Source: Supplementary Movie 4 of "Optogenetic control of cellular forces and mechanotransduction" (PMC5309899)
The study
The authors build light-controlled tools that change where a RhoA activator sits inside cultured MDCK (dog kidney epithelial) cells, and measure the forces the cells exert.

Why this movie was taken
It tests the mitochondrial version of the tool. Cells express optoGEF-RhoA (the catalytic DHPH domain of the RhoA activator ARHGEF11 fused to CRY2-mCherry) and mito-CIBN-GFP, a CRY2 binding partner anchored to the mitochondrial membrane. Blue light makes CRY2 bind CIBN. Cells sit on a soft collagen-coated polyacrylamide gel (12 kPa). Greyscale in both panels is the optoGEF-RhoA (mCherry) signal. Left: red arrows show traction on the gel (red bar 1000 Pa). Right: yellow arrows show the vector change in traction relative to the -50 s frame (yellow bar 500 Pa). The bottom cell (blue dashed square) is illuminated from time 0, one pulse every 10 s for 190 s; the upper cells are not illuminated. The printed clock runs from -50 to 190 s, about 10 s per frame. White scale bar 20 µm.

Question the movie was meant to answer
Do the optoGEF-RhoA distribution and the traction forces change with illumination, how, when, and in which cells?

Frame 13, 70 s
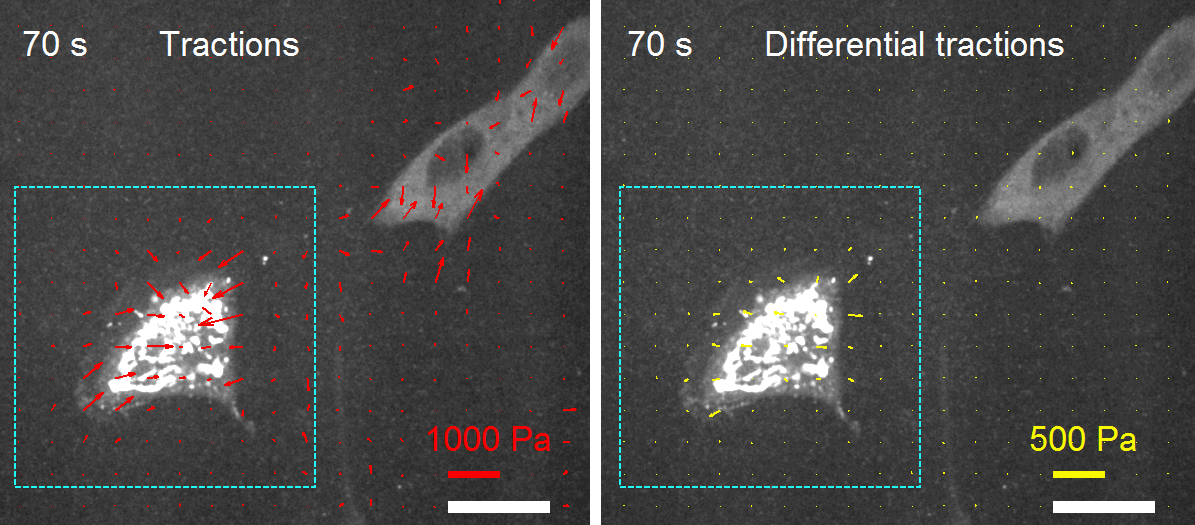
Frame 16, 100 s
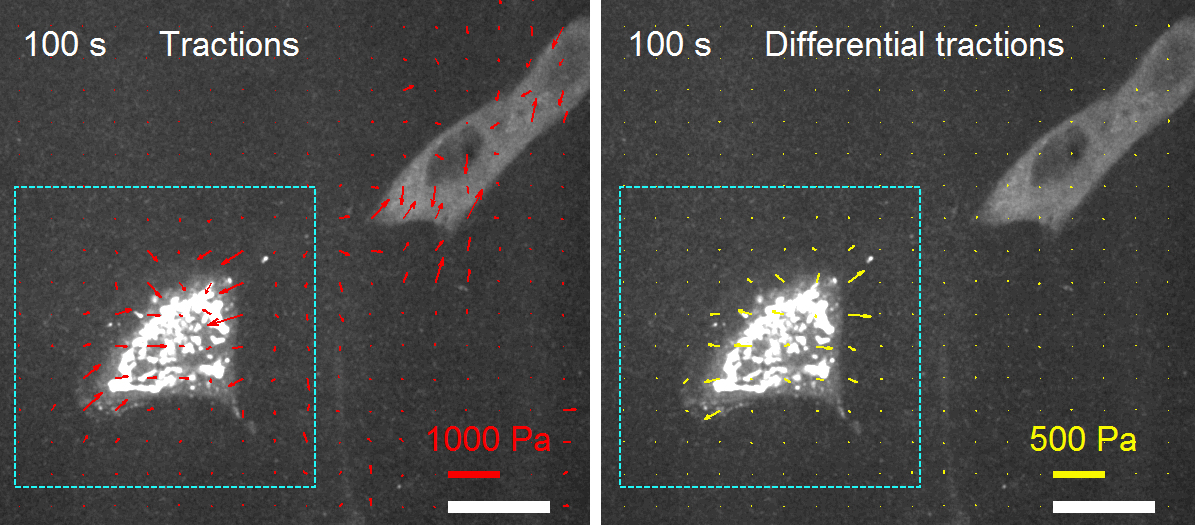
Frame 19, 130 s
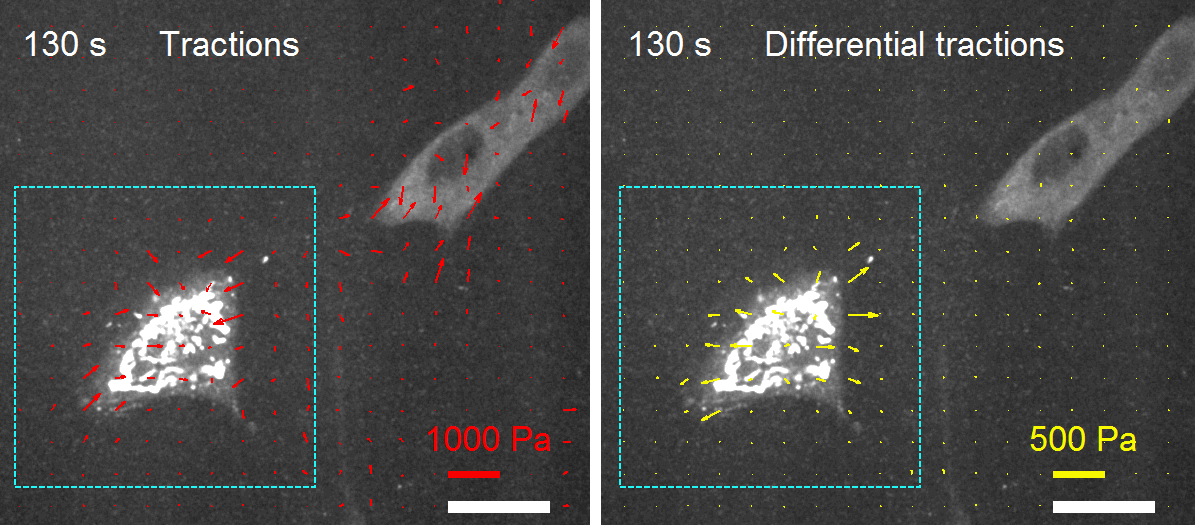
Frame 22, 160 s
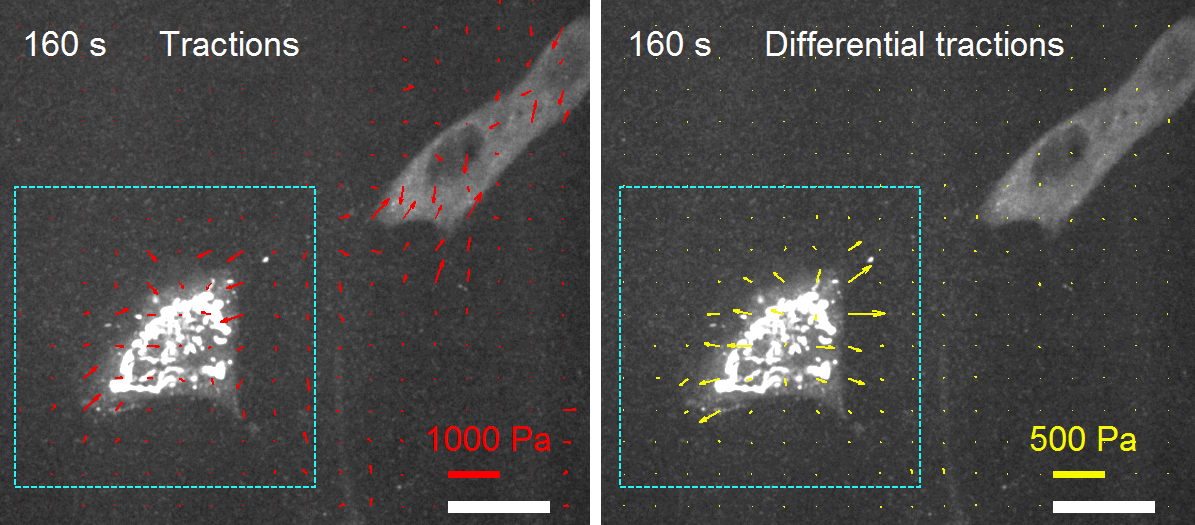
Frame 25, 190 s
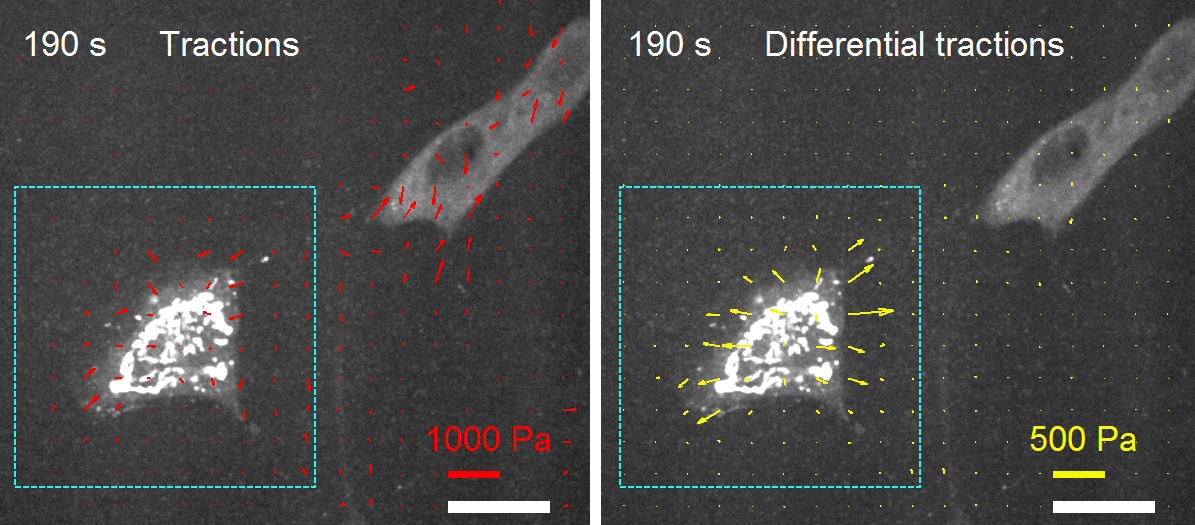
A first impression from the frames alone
Traction turns and grows toward the tail while the rest of the cell relaxes. In the frames, the arrow at the tail base is only a speck before light. From about 70 s it becomes a short arrow pointing along the tail, away from the cell body, and it is still there at 190 s. The site just above it starts with an inward, sideways pull and ends with a short arrow turned toward the tail. Two interior sites nearby also gain a component in that direction. Simple scaling down of a contractile pattern should shorten arrows, not turn them or lengthen new ones. Inference: load may be redistributed. As the upper right edge loses tension, the bent lower edge or tail may carry a larger share, or residual elastic or compressive stress may be revealed. These arrows are small, and smoothing of the traction reconstruction beside a strong, fading source could also produce them.

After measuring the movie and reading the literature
Tail arrow turns as inward pull fades
In one cell relaxed with light, a small force arrow at the tail base turns and lengthens, but its change points the way that losing an inward pull would and the same change is drawn on nearby empty gel, so the movie does not show force moving to the tail, and why the arrow pointed down before light is unknown.

Two tests the question needs could not settle it. The authors' inversion cannot be repeated without raw bead displacements, and my own fit with a force-free tail gave tail-base predictions too variable to use (rightward change from -7 to +20 px against 3.7 seen). What follows is from one lit cell.

That cell loses most of its inward pull over 190 s. The first reader saw one small arrow at the tail base do the opposite. In the pixels this is true: 5.5 to 8.8 px, turning about 31 degrees. But it was not a speck before light; it already pointed down. The site above turns and halves, and the nearest interior site reverses at about constant length. Of 40 sites in the lit-cell box, only the tail base lengthens by 2 px or more; so do 2 of 18 on bare gel and 2 of 31 at the unlit cell.

Does load move onto the tail? The direction argues against it. A tail under more tension should pull the gel toward the body. The change points away, as at 15 of 16 rim sites, which is what losing an inward pull looks like. The time course of the far left side plus a constant explains 91% of the tail-base variance. Cell-free gel one step right changes by 3.6-4.5 px at 3 of 3 measurable sites, against 4.7 px.

The reader argued that fading cannot lengthen an arrow. It can if a constant part underlies it. Such a part was there before light, and fixed arrows of 10-13 px sit on cell-free gel two steps right. Its cause is untested; a local reference or tracking offset is my inference, since far bare gel is quiet.

Some results cut the other way. In an edge-band simulation, smear onto an empty tail was 0.54 of the node above; the movie shows 0.25. That may mean a poor model or a small inward gain at the tail. The interior site (179,378) moves out and back and fits one mode poorly (R2 0.74). Uneven relaxation in the lower right therefore remains possible.

The source paper reports relaxation and plots the outward change (Fig 2, Supp Fig 2); nothing I inspected mentions the tail. Local relaxation of MDCK cells also lowers traction (PMC8654997). Repetition is not testable: this is the only relaxation movie with tractions.

A side result is firmer. Yellow arrows match red change pixel for pixel (0.99, 21 sites), yet equal bars read 500 and 1000 Pa, so one scale is off twofold.

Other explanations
1. Load shifts to the tail (first reader), about 7%. For: total length rises 3.3 px; the leakage shortfall above; long actin bundles into a tail persist at 10.5 min in 1 other relaxing cell, no traction measured. Against: more tail tension should pull the gel toward the body, and the change is away from it; similar change on cell-free gel at 3 of 3 sites; timing follows the rest of the cell.
2. Real residual elastic or outward stress in the lower right corner, about 10%. For: direction, and interior (211,378) reverses with a 12-13 px change. Against: the downward tail arrow predates light, and equal or larger fixed arrows lie on cell-free gel.
3. Smear from the upper-right source alone, about 3%. In the edge-band simulation that source gave 0.03 of a 0.32 maximum at the tail base.
4. Random noise only, very unlikely: pre-light sd is 0 px at pixel resolution and the drift is steady. But 2 of 18 bare-gel sites also lengthen by >=2 px.
5. Strictly uniform fading with no constant part: does not fit, 12 of 40 sites turn over 30 deg, though overlap makes some interior angles unreliable.

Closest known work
Nearest, opened: PMC5309899 (source). Same movie, with the whole-cell relaxation and outward change. What is left beyond it is one small site whose constant part is unexplained, and the scale mismatch.
- PMC8654997 (passages opened): local optogenetic myosin relaxation lowers traction in MDCK cells, and membrane on the opposite side often retracts. Local not whole-cell; the passages read describe no traction gain elsewhere.
- PMC5477492 (passages opened): local RhoA activation raises traction at distant existing adhesions. Activation, not sequestration.
- PMC6345967 (passages opened): L2-regularised maps can show background traction outside the cell almost comparable to real traction. Different reconstruction.
- PMC9989885 (passages opened): optogenetic activation on patterned cells; the passages read cover activation and relaxation times.
- PMC10719052 (abstract opening only): boundary-dependent force priors.

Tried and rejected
- Tail-specific timing: not found; follows the left side.
- Tail-specific size: not found; similar on 3 of 3 cell-free sites.
- Upper-right leakage alone: not supported by the edge-band simulation.
- Confined-force fit with a force-free tail, 18 settings: inconclusive, predictions too variable. The half-space and the scaling of the PIV window to arrow spacing are assumptions.
- First regression of yellow on red change (r=0.76) was spoiled by overlapping arrows; per-site ratios used instead.
- Not possible: the authors' own inversion with other regularisation, without raw displacements.

